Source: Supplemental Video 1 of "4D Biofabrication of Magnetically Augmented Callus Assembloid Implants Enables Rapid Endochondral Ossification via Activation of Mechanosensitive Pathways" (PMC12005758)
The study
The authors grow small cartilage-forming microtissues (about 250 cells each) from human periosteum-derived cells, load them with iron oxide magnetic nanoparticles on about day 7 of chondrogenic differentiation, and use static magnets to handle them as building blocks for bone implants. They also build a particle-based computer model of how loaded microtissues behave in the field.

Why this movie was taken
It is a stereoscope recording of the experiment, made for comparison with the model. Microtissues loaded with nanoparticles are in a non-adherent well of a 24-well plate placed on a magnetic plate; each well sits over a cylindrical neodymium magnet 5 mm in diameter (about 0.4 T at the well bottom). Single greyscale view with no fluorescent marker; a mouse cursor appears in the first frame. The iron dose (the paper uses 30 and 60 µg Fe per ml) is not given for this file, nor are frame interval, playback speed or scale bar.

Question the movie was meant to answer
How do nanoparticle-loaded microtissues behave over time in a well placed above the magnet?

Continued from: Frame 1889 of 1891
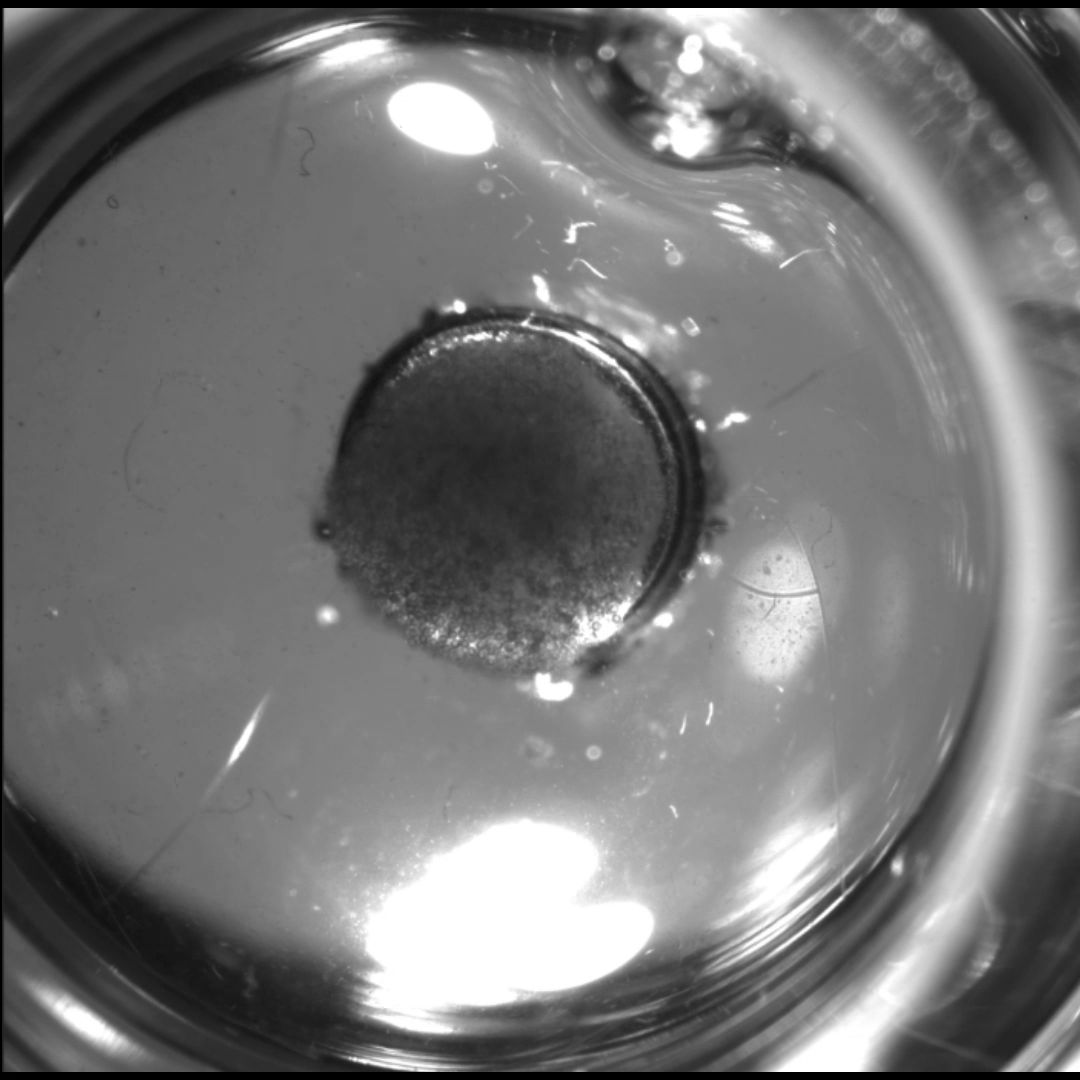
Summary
Each microtissue is a ball of about 250 cells bound by adhesion and early matrix. Its iron cargo, probably held mostly in endolysosomes, lets a field gradient pull the whole ball against drag and floor friction; the cells need not crawl. By frame 9, hundreds of separate tissues surround the magnet, and nearby ones streak inward. Most are captured by frame 49 and almost all by frame 177, the farthest last. They pack into a granular disc over the magnet; protruding beads tuck in until about frame 300, and its radius then holds within about 1% to frame 953. A tool enters near frame 993. The disc is intact at frame 1081 and gone by 1085, and the magnet's face is largely bare by 1137. Many separate tissues appear from about frame 1145, swirl, and are captured again more slowly, nearly completely by frame 1589. From about frame 1593 handling carries the disc off-centre with the well floor. It creeps back about 0.4 mm over frames 1622–1656, is shifted again, creeps about 0.1 mm more by frame 1865, and ends slightly off-centre. Grains remain distinct, with no visible fusion. Real durations are unknown.

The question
Loaded microtissues move toward the magnet, fastest when close, and form a compact disc matching its 5 mm face. Later arrivals settle mainly at the rim. The disc then stays put, moves as one body when the well is shifted, and slides back toward the centre, more slowly as it gets closer. The movie answers clearly where the tissues go and in what order (frames 9, 49, 57, 297 and 537; second capture to 1373 and 1589). It answers only partly how fast, without a frame interval, and how they stack, from one view. Without an unloaded or magnet-free control, it cannot fully separate magnetic pull from swirling, which visibly carries tissues early in the second capture; the slow radial arrivals and the creep over a still floor strongly favour magnetism.

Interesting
1. Gathering seems largely reversible. The disc is lost within about four frames and separate tissues reappear by frame 1149, with some small clumps of two to about five, suggesting that contact had fused few of them. Moderately sure: the transfer was hidden, and a fresh batch is possible. Two older modules of this cell type needed about a day to fuse (PMC6974953). Test by labelling tissues, resuspending them after set contact times, and counting singles and clumps.

2. The disc slides as a cohesive body, and its creep slows more than tenfold near the centre (frames 1622–1656 against 1729–1865). The motion is fairly certain, the cause is not: a weaker sideways pull, floor friction, magnetic packing or early cadherin and matrix adhesion could contribute. Test by removing the magnet at intervals, with and without calcium chelation, and by changing floor coating.

3. The second capture took about seven times more frames than the first to halve the tissues on the floor. Suspension and residual swirl, lost iron or a change in playback speed could explain it. Low confidence without a clock. Test by recording at a known frame rate, with settled and stirred tissues, and measuring iron per tissue against speed.

